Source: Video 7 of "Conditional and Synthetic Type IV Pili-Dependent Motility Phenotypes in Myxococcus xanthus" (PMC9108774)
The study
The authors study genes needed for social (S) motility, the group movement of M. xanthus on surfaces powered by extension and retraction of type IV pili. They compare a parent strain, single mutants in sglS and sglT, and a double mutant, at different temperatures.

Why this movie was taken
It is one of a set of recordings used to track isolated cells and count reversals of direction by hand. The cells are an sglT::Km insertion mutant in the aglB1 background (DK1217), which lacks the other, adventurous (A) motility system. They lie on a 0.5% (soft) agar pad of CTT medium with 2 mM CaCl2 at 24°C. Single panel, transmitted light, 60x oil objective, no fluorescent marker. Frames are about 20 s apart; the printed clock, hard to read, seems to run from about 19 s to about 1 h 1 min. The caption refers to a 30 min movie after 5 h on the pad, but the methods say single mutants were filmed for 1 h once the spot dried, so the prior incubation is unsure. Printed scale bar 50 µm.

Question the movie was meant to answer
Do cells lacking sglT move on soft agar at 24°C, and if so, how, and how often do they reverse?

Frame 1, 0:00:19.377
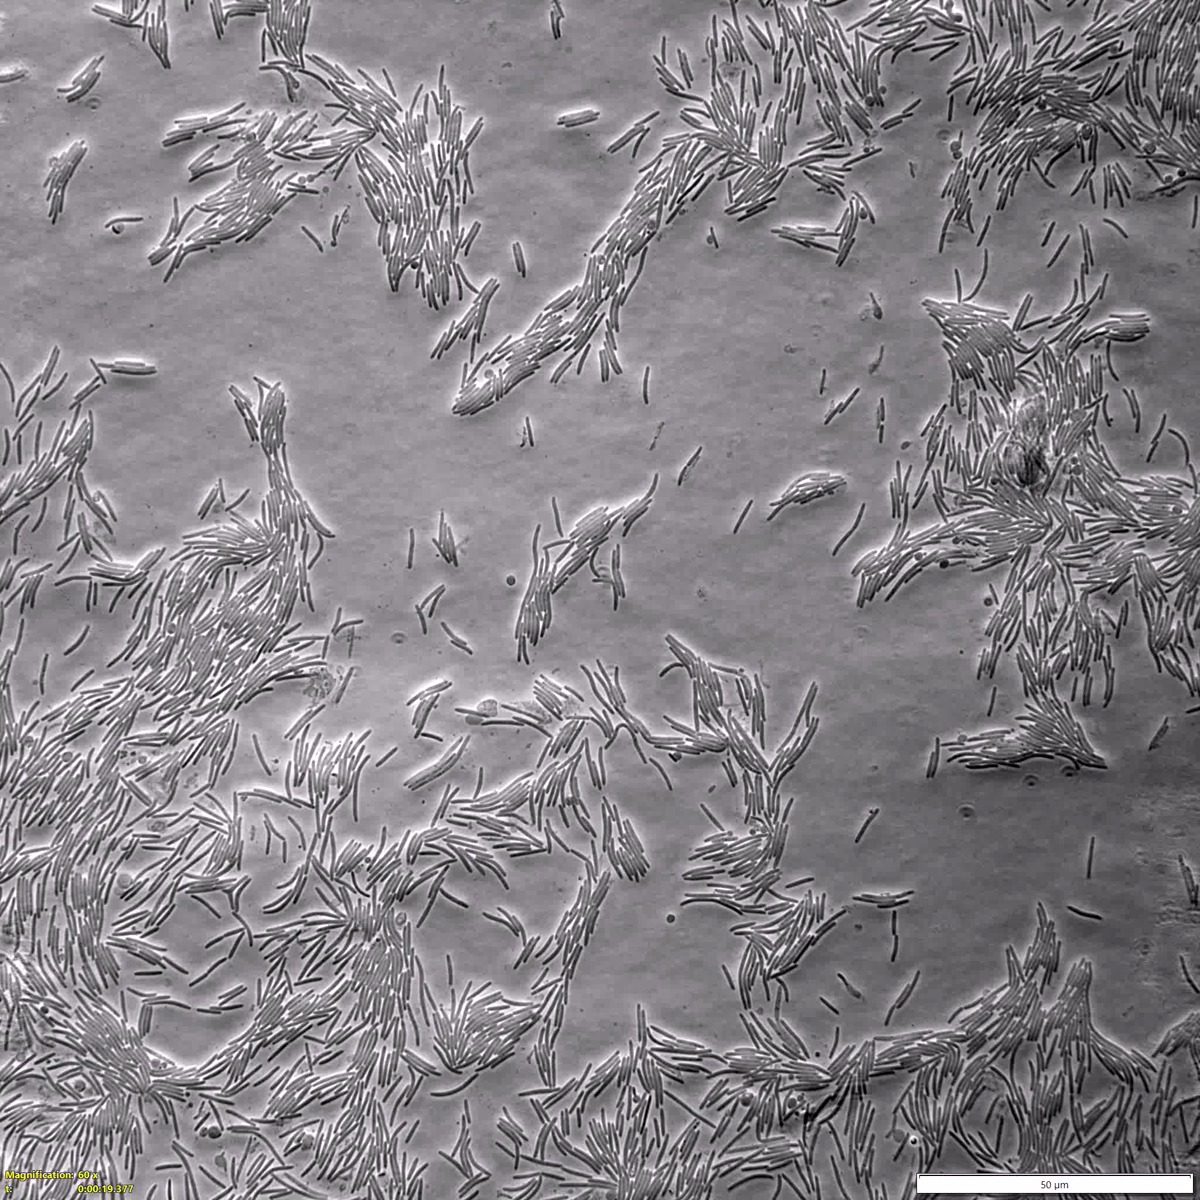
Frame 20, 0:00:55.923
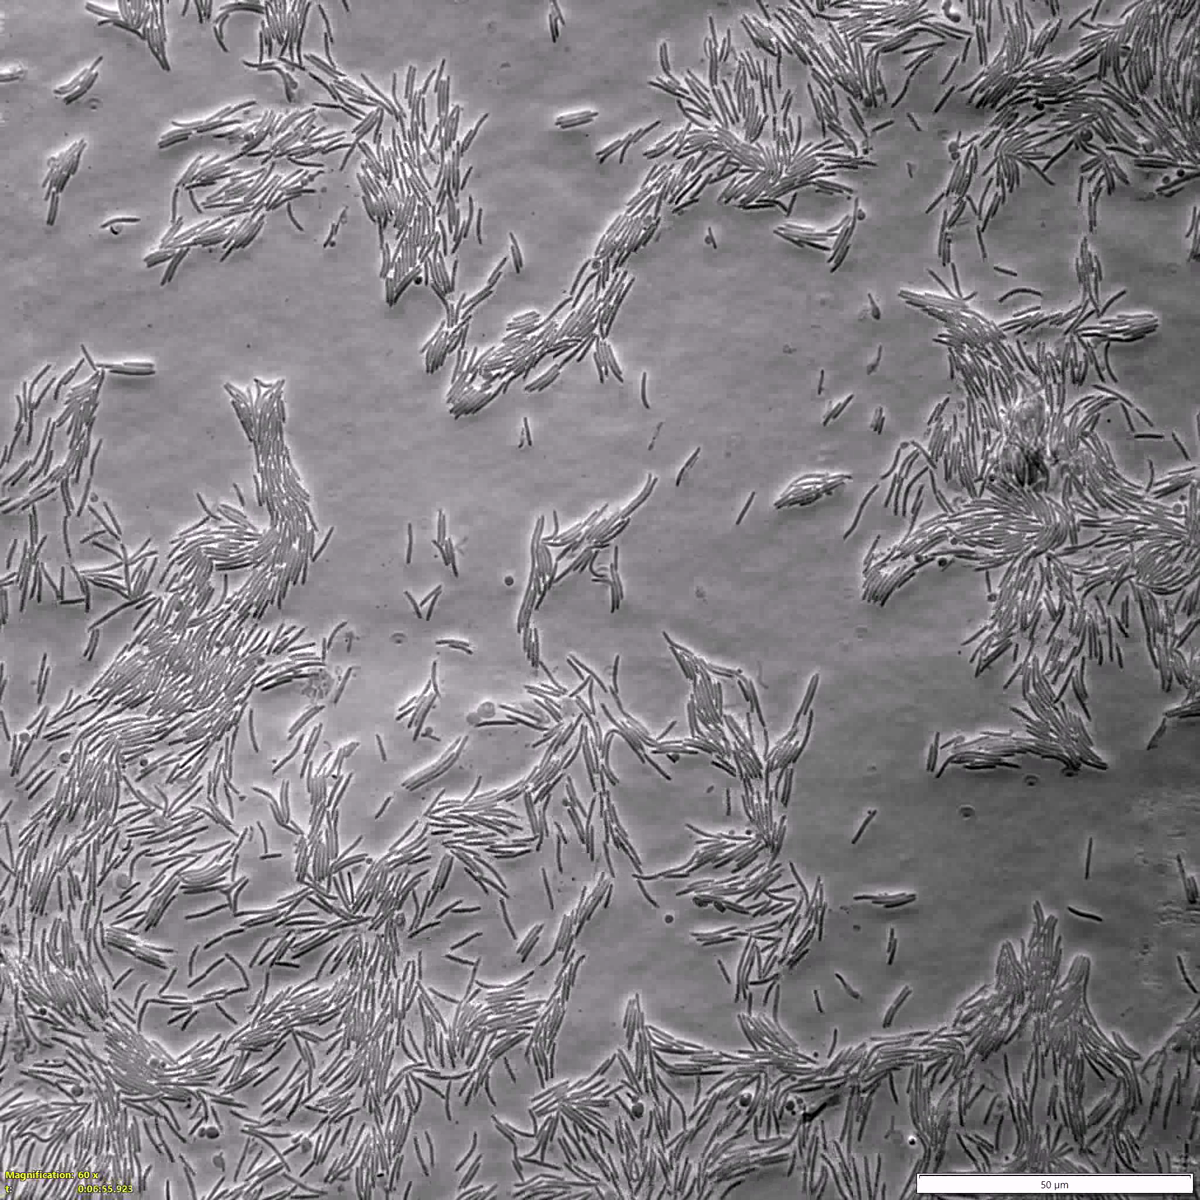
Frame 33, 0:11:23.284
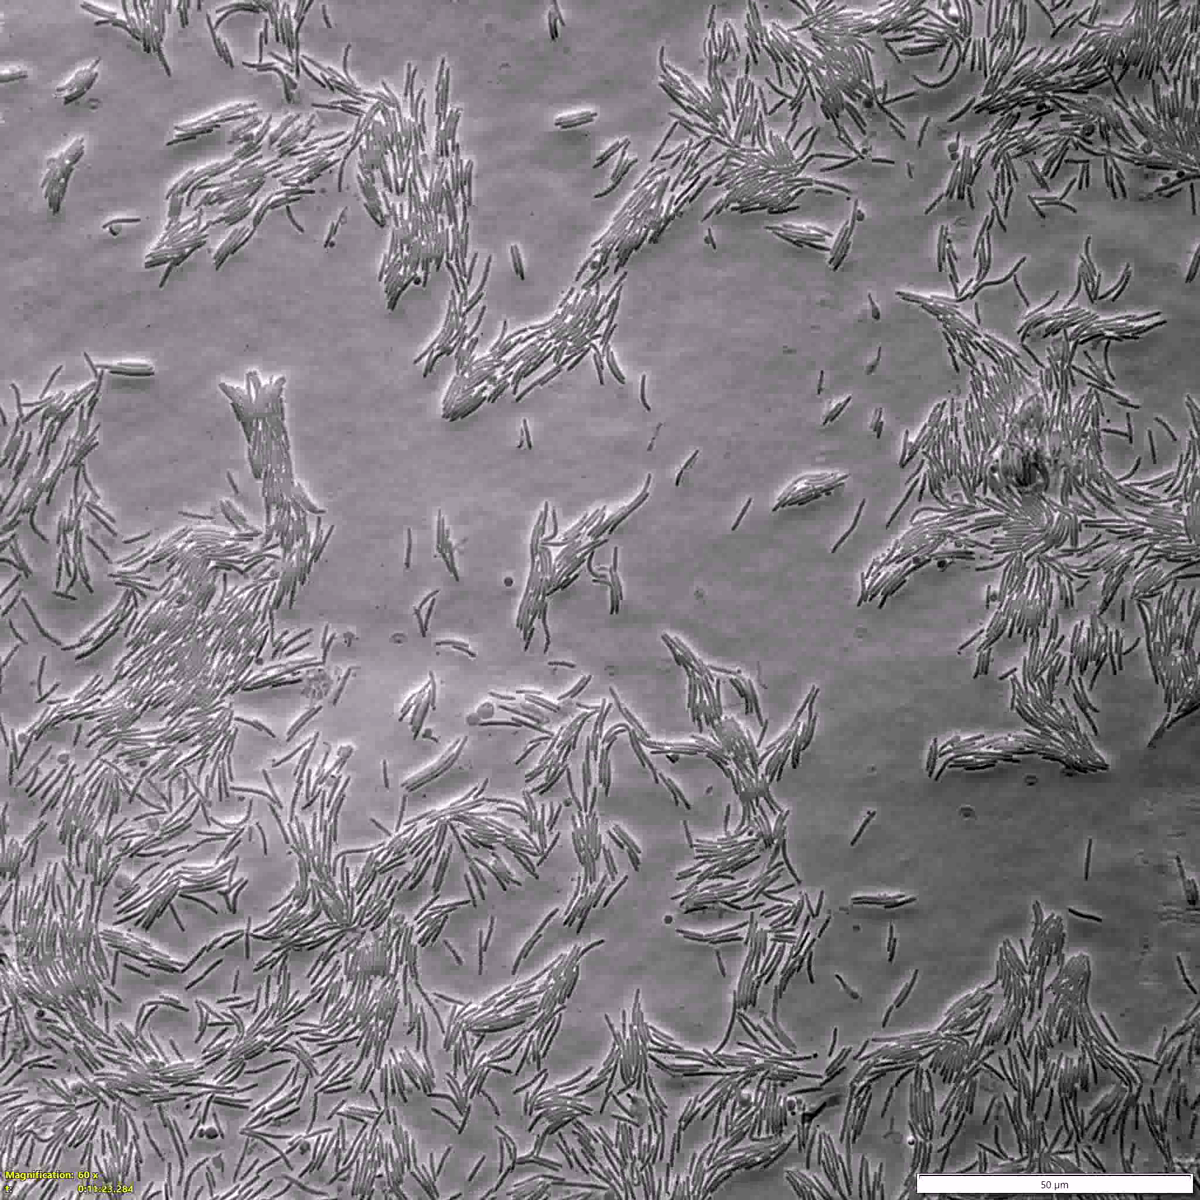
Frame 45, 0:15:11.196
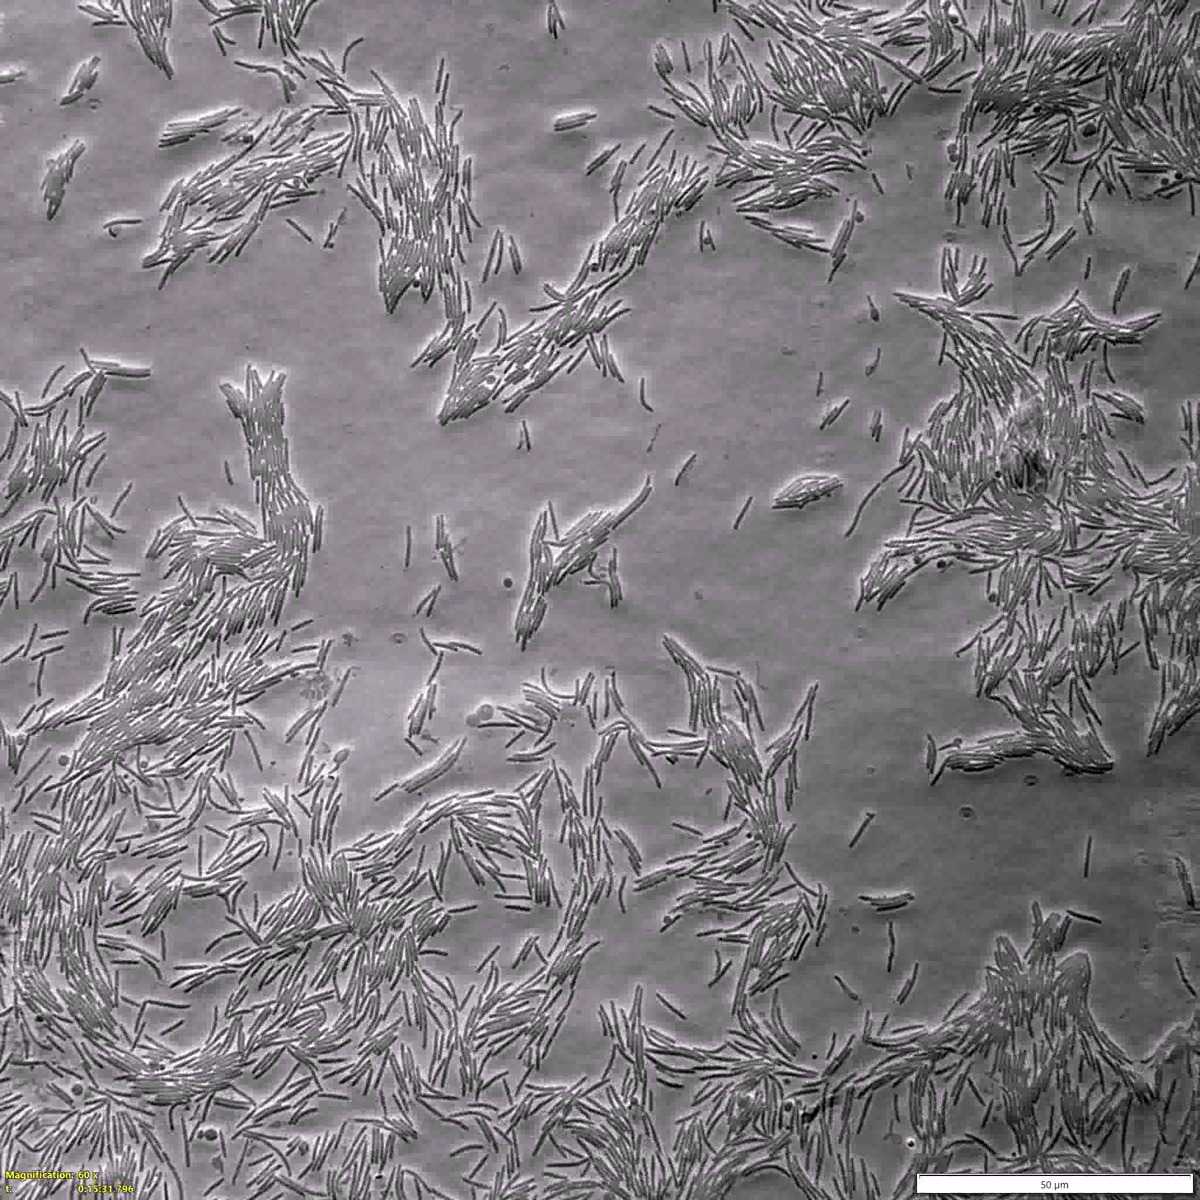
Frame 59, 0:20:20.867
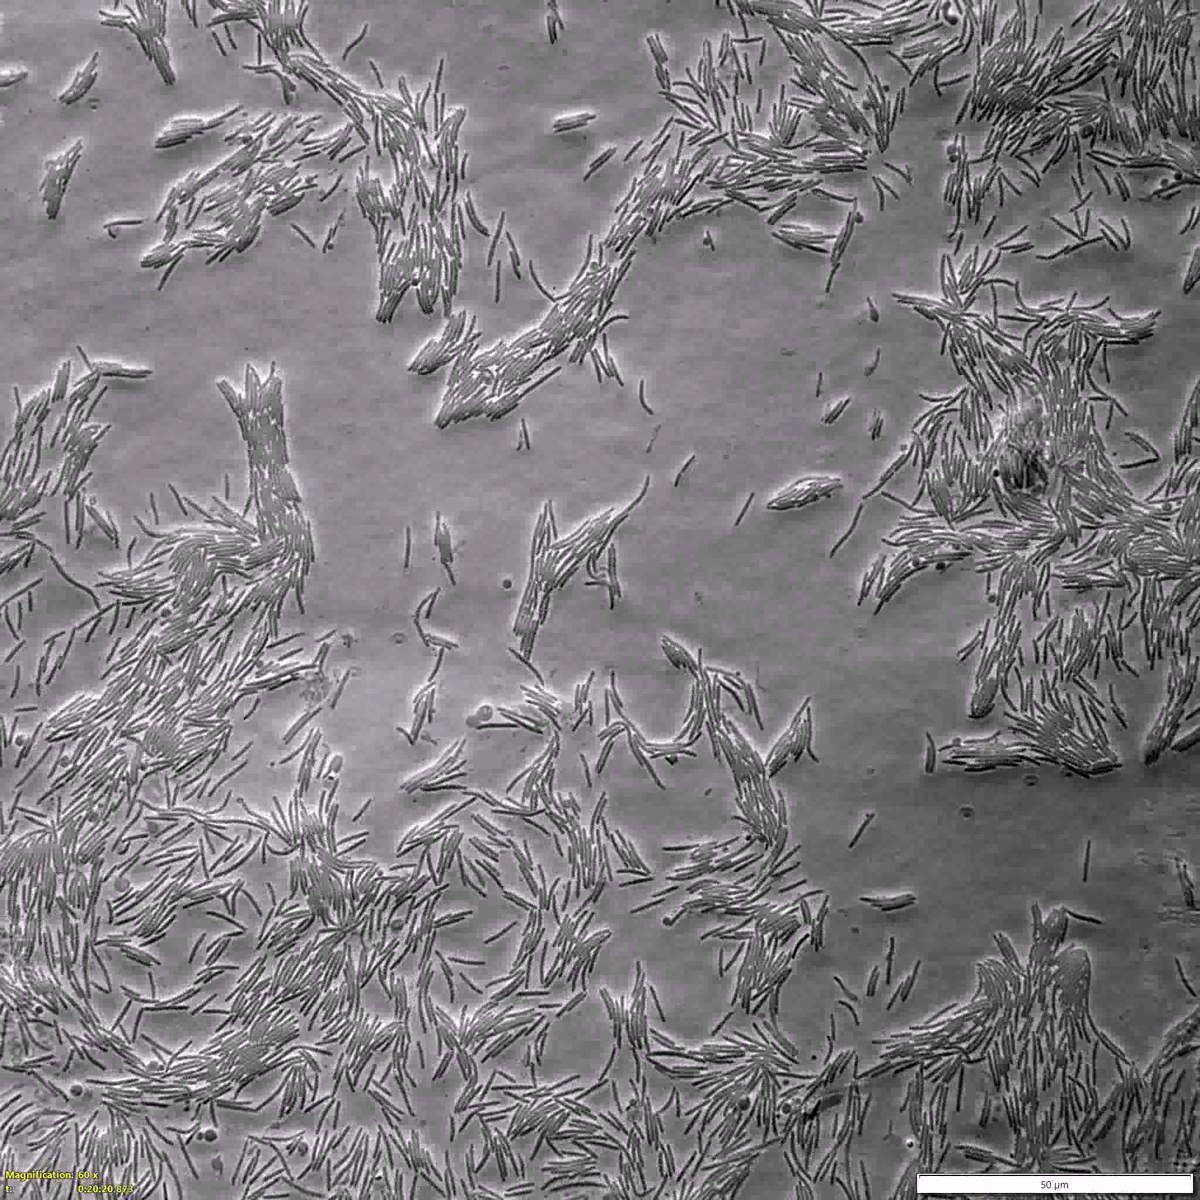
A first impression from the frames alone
Raft ends turn from forked or frayed tips into dense, smooth-edged caps that creep outward in opposite directions. Seen: the tall raft starts with a two-pronged tip, fills into a block by about frame 101 and ends as a rounded lobe. Its flanking raft builds a similar cap, and the diagonal raft's tip becomes broad and blunt. The caps gain roughly 10-15 µm in an hour, two roughly parallel and one nearly opposite, so uniform drift cannot explain all of them. Established: without A motility, active movement should depend on type IV pili. Inference: the cells may advance as cohesive, matrix-bound caps pushed or pulled from behind, which would be the only lasting spread in a field otherwise dominated by exchange. Growth is probably too slow to supply all of it, and a wetting film held at the raft edge could also smooth the outline.

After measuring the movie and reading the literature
Bacterial raft tips become slow, creeping caps
In one movie of soil bacteria, seven raft tips moved about 5 to 17 micrometres onto bare agar in an hour, some packing into blunt blocks of parallel cells, which is probably a close-up of ordinary group spreading, although its motor was not tested.

Missing tests first: there is no pilus-less strain, matrix stain or open-edged parent at 24°C among these movies, so the motor, the glue and any role of sglT are untested.

In this movie most cells shuttle within rafts, but several raft ends advance onto open agar. Loose or forked tips fill with parallel cells and become blunt (smoothness judged by eye). After removing 2.3 µm of drift, 7 of 9 strips, placed by eye, showed advance of about 5 to 17 µm in several directions; one strip was a false jump and one unusable. All three tips named by the first reader are among the seven. The effect is local: 9.3% of the open edge moved out more than 3 µm.

How the caps move was tested in few cases. In the diagonal cap, cells kept their arrangement (20 s correlation 0.91-0.97) while the raft behind rearranged (0.56-0.75). The tall cap did not keep this: its fixed window fell from 0.97 to 0.56, perhaps because the cap left it. Late in the movie the diagonal cap was nearly cut off, and 8 of 8 patches moved outward at 0.14-0.24 µm/min, the rear at least as fast as the front. This argues against growth as the main cause and against a need for push from a connected raft, in that one cap. Earlier patches were less uniform, and the kymograph front is faster than the patches, so the speed is uncertain about two-fold.

In two of two movies where cells scarcely move, ΔsglS at 33°C and the double mutant at 24°C, only 0.4% and 0% of edge advanced. They also differ in temperature or incubation. The former contains dense blocks without creep, so packing alone is not evidence. A liquid film may still round the outlines.

Nothing ties the caps to sglT. Parent edges at 33°C advanced more (12.7%), though the one packet examined dissolved. Parent and ΔsglS movies at 24°C were too crowded. The paper finds this mutant normal at 24°C.

The source paper does not describe the caps, but it shows rounded flares and flare buds, the likely outcome. Spread of similar order is reported for colonies without A motility, and the most relevant colony-expansion paper was not opened. I judge this a close-up of known social spreading. The only possibly new element, one nearly separated packet that keeps creeping, rests on a single case.

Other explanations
1. Growth as the main cause, about 5%. Against: the rear of the one tested cap moves outward as fast as its front, and Video 2, at a warmer temperature, has median edge change 0.18 µm in an hour. No growth rate was measured here.
2. Liquid film as mover, about 12%; as contributor to the smooth outline, perhaps 40%. A bright halo fits a meniscus. Against as mover: nearby single cells stay put, caps move in several directions, and Videos 2 and 6 do not creep. Video 6 had 5 h of incubation, so its film may differ; film was not measured.
3. Drift or focus, under 2%: drift is small, uniform and removed.
4. Static packing, about 3% for the advance. It can explain the dense look: Video 2 holds dense aligned blocks without creep.
5. An sglT-specific effect, about 8%, untestable here.

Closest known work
Nearest opened: PMC9108774 (source). Same strain and temperature, rounded flares at the colony edge; differs in low magnification and hours to days. Left as new: only the cell-scale view of tips packing and, in one case, nearly separating while moving on.
PMC11752065 (opened, passages): A-S+ colonies spread at almost 6 µm/h, same order as the 5-17 µm/h here; differs in gel, medium and colony scale.
PMC7668184 (opened, passages): motile cell groups are intrinsic to twitching-dependent motility; no cap growth or separation in the passages read.
Not opened, search openings only: PMC4928896, S-motile colony expansion driven by growth, motility and exopolysaccharide, probably the closest in subject, and it may already contain this; PMC2230681 and PMC8570273, swarming model and flares; PMC13584747 and PMC11868832, PilU, the latter with a thick multilayered colony edge.

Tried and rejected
Drift as cause: rejected. Growth as main cause: disfavoured, without a measured growth rate. Continuous push from a connected raft: weakened, one cap only. Caps as the only spread: not shown. Dense packing as evidence of active caps: rejected, Video 2 has it without creep.
Went against or failed: tall cap exchange rose; one of 7 mid-period patches did not advance and speeds ranged four-fold; front speed differs between kymograph and patches; side lobe first retracted; two of 9 strips failed; Video 1 edges advanced more than this movie's. The first control script stopped with an error and was redone. Landmarks with poor match in a check were dropped. PMC4928896 could not be opened for lack of calls.

